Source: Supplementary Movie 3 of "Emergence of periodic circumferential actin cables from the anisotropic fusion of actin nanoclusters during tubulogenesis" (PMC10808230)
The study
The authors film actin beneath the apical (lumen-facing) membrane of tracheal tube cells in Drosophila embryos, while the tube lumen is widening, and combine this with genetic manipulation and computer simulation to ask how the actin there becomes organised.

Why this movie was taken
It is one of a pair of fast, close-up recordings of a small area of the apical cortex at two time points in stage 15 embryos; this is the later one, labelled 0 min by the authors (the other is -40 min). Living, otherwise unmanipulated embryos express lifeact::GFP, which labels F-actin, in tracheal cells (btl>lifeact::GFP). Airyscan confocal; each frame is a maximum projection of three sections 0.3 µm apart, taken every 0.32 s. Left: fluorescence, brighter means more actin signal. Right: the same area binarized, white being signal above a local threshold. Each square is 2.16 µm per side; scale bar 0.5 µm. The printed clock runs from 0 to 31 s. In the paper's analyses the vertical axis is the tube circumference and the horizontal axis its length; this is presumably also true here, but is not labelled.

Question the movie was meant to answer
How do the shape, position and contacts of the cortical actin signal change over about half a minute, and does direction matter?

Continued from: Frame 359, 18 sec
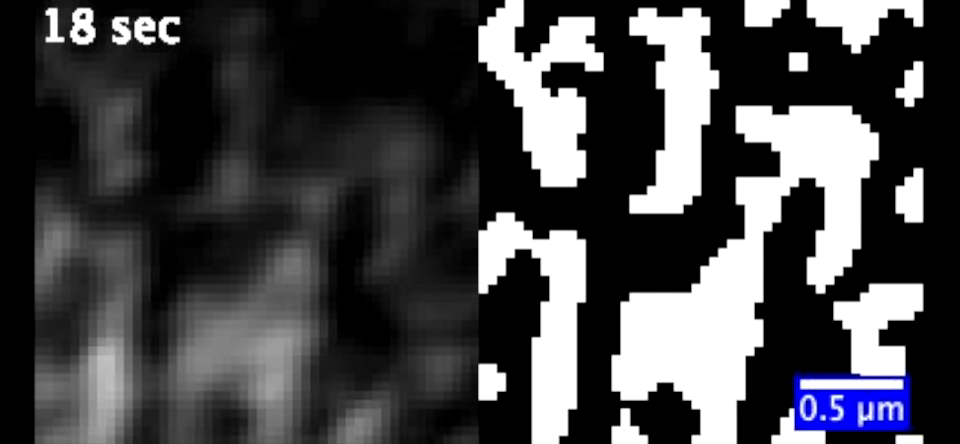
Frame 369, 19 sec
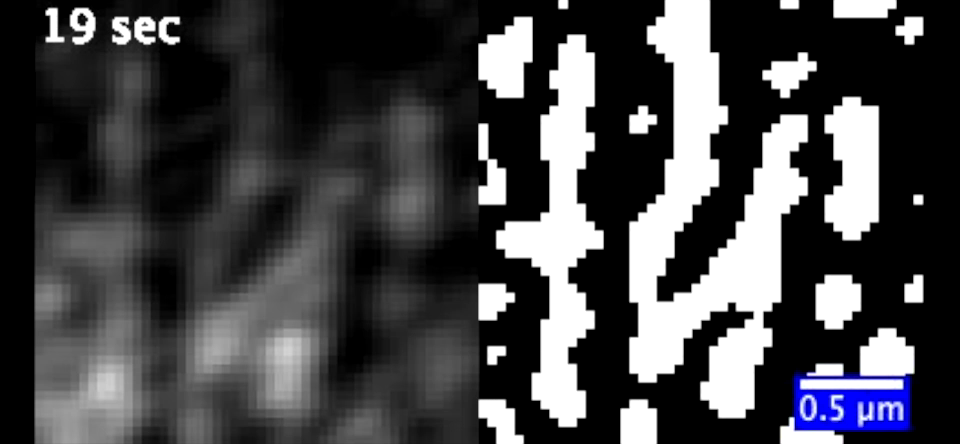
The long, steady assembly regains end-to-end continuity as the signal recovers. It rejoins its upper segment in two successive acquisitions, first through a thin neck and then a wider junction, making a strand about 1.9 µm long. The two had been parted since soon after 13 s, apart from one brief contact, and the gap had dimmed with the rest of the patch, so some of the original actin probably remained between them below threshold. A transverse bar still crosses the lane where the arch was, so off-axis actin persists.

The central body keeps both limbs within about 0.6 s of further brightening, one ending in an intense focus and nearly separating at 19 s. The upper central strand reaches about 0.4 µm farther down and meets the body beside a narrow slit. Growth, alignment of faint filaments and recovery of signal are all possible at this speed.

The arch to the opposite lane opens within one step, leaving a circumferential rod that then shortens. Even while this sideways contact is lost, the older oblique junction at the centre remains.

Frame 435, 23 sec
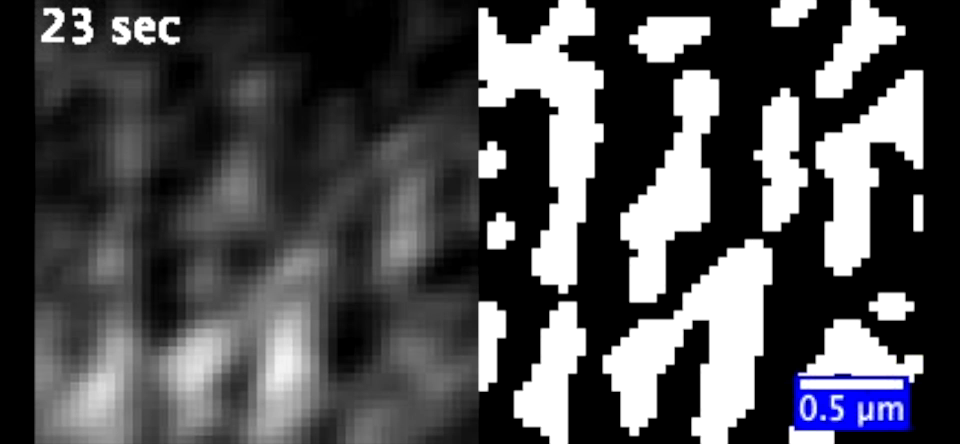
The cortical actin regains much of its signal over 4 s while keeping both its lanes and its central off-axis junction. The displayed signal rises by about a quarter, and the two lower central limbs brighten most visibly. Recovery of the whole patch explains most of this, although local assembly has time to contribute. The limbs stay joined through the oblique body in nearly all acquisitions, with a parting at about 22 s, and form a fork again by 23 s. A junction across the lanes can thus outlast many end-to-end contacts.

The long, steady assembly parts soon after 19 s, links briefly to the central lane, rejoins along its own line by 22 s and at 23 s has only a narrow gap. Its position survives these separations, probably because weak actin remains along it.

The opposite lane is joined by an arch at 20 s, reads as tilted pieces at about 21 s and is a circumferential rod again by 22 s. Alignment therefore returns on the same lines, but it does not depend on losing every sideways link.

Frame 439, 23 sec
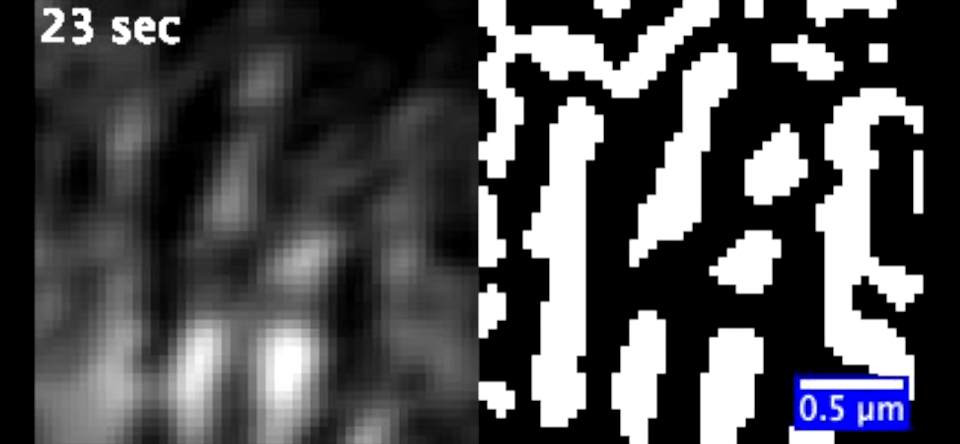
The central fork opens in one acquisition, leaving its limbs as bright, nearly parallel rods and the junction actin as a separate oblique cluster. The dense actin on either side stays in place, so the change lies in the weak connection between them. A similar opening at about 22 s closed again within a second; this one may also be a brief dip below threshold, although release of crosslinks is possible. The upper central strand loses its lower tail at the same time.

The long, steady assembly closes its narrow gap along its own line, making a strand about 1.6 µm long, and sheds a sideways link at the top. It has now been continuous in most acquisitions over some 2 s, so this contact is better supported than one frame alone would allow. Its lower focus becomes more diffuse.

The opposite lane reads as a longer strand of about 1.3 µm with two sideways branches and a dimmer focus. In one step this could be scatter as well as redistribution. Gain along one lane and sideways contacts in another again occur together.

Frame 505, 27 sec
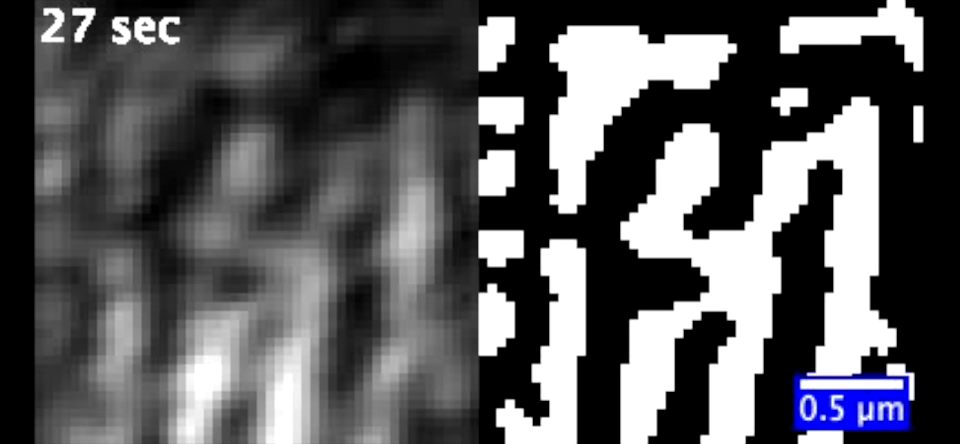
The central actin loses its long-standing oblique connection while its connection along a lane becomes steady, the clearest reorganisation of contacts so far. The oblique cluster between the lower limbs had linked sideways to one of them in about four-fifths of acquisitions. Around 24 s it still bridges both, then separates, and from 25 s it is joined to the other limb in every acquisition, forming a strand over 1 µm long close to the circumference. The sideways link reappears only twice, the second time at 27 s. Filaments on that side may have lost crosslinks or shifted, since dense actin persists in both limbs; nothing labels the cause.

The opposite lane is continuous throughout and brightens in its lower part more than the patch as a whole, so local gain of F-actin is plausible there, as is better focus. It sheds an arch to the centre, is a straight rod by 26 s and meets the arch again at 27 s.

The long, steady assembly is continuous in most acquisitions until about 25 s, then parted as the actin at its gap weakens. Circumferential contacts can last, but do not always.

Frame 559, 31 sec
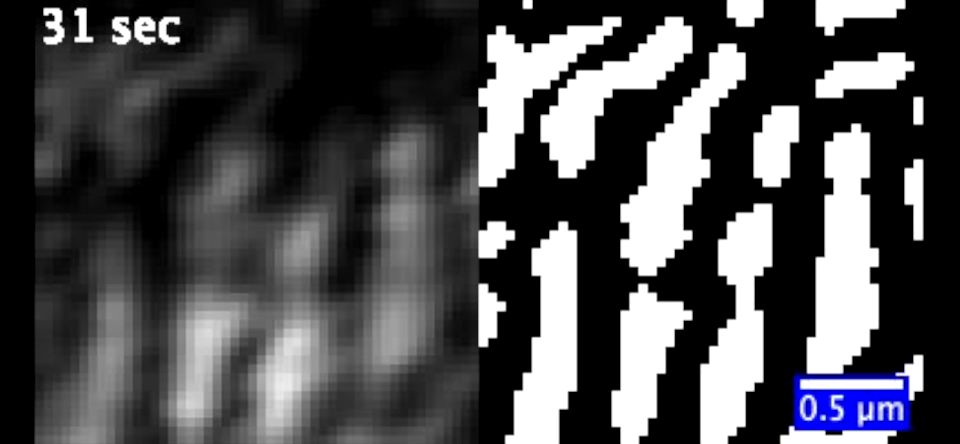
The cortical actin ends the recording as several separate, nearly circumferential strands, with one lane-wise union still intact. The former oblique cluster stays joined to one lower limb in every acquisition, narrowing to a neck at the end, and its earlier sideways link to the other limb does not return after 27 s. Crosslinked or overlapping filaments could hold the union. The opposite lane is also continuous throughout.

Other sideways contacts still come and go. The arch from the opposite lane to the centre opens by 28 s, returns once near 29 s and again around 31 s, and is open in the last acquisition. The link between the upper central strand and its neighbouring limb lasts, with a brief break, until about 29 s, after which the strand touches the other limb end to end and parts.

The long, steady assembly stays parted from its upper segment, the actin above remains faint and oblique, and the displayed signal falls by about a quarter. Alignment has therefore strengthened at the centre without becoming a set of finished cables. One patch cannot measure how strongly direction affects contact lifetime.

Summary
Beneath the apical membrane of the tracheal tube, F-actin forms a few near-circumferential lanes joined by off-axis links. At 0 s, Lifeact::GFP already marks two flanking assemblies and two central strands, joined by an oblique bridge. This central junction changes shape into an oblique, two-limbed body by about 14 s, but is present in about four-fifths of acquisitions until 25 s. Meanwhile, end-to-end continuity in the flanking lanes weakens. From about 13 to 18 s the displayed signal falls to 30% of its starting level; it recovers to nearly 90% by 27 s. Around 25 s the central actin loses its oblique link to one limb and stays joined to the other along a lane until the end.

Most faster changes are not reliable movements. Neighbouring acquisitions differ almost as much as those a second apart, and the scatter rises with brightness much as photon noise would. The apparent meshes and arches of single acquisitions at 15–18 s therefore cannot show filaments sliding or crosslinks exchanging, and their speed does not rule out polymerization. No finished cables form.

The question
The movie answers the question partly. The lanes keep their positions and bias for half a minute, while contacts form and break over seconds. The 0 and 31 s frames show the bias; the arch at 15–18 s and the oblique body show that off-axis actin can persist too.

Direction matters for arrangement. Orientation is clearly stronger here than in the −40 min movie, where the same measurement gives only a weak bias. Clusters also shift about twice as far along the presumed circumference as across it, against 1.3 times at −40 min, although flickering strand ends inflate this. Direction alone does not set contact lifetime: an oblique link dominated for over 20 s, while the long, steady assembly stayed parted after 25 s. The late gain in circumferential contact fits selective loss of off-axis links, but it is one case. Lifetimes from many patches would be needed.

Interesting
First, the lanes shift together by about 0.1 µm, mostly before 12 s, yet neighbouring strands at 31 s are still roughly 0.45 µm apart. The patch probably drifted as a unit. A membrane or matrix template, or persistent unresolved actin, could hold the spacing. Confidence is moderate for position, low for cause. Imaging actin with a membrane or matrix marker until ridges form would test this.

Second, two lower central strands are present at both ends of the movie; what changes is the connection between them. Loss of off-axis links could turn a branched array into separate cables without adding lanes. Confidence is low to moderate, since this is one event. Longer tracking, with crosslinker or myosin perturbation, could test it.

Third, the dimming is reversible and strongest in the upper part of the patch, so bleaching alone cannot explain it. The cortex may have tilted or moved in depth, or actin density may have pulsed. Depth movement is likelier, but confidence is low. Fast volumetric imaging with membrane and myosin markers would separate them.

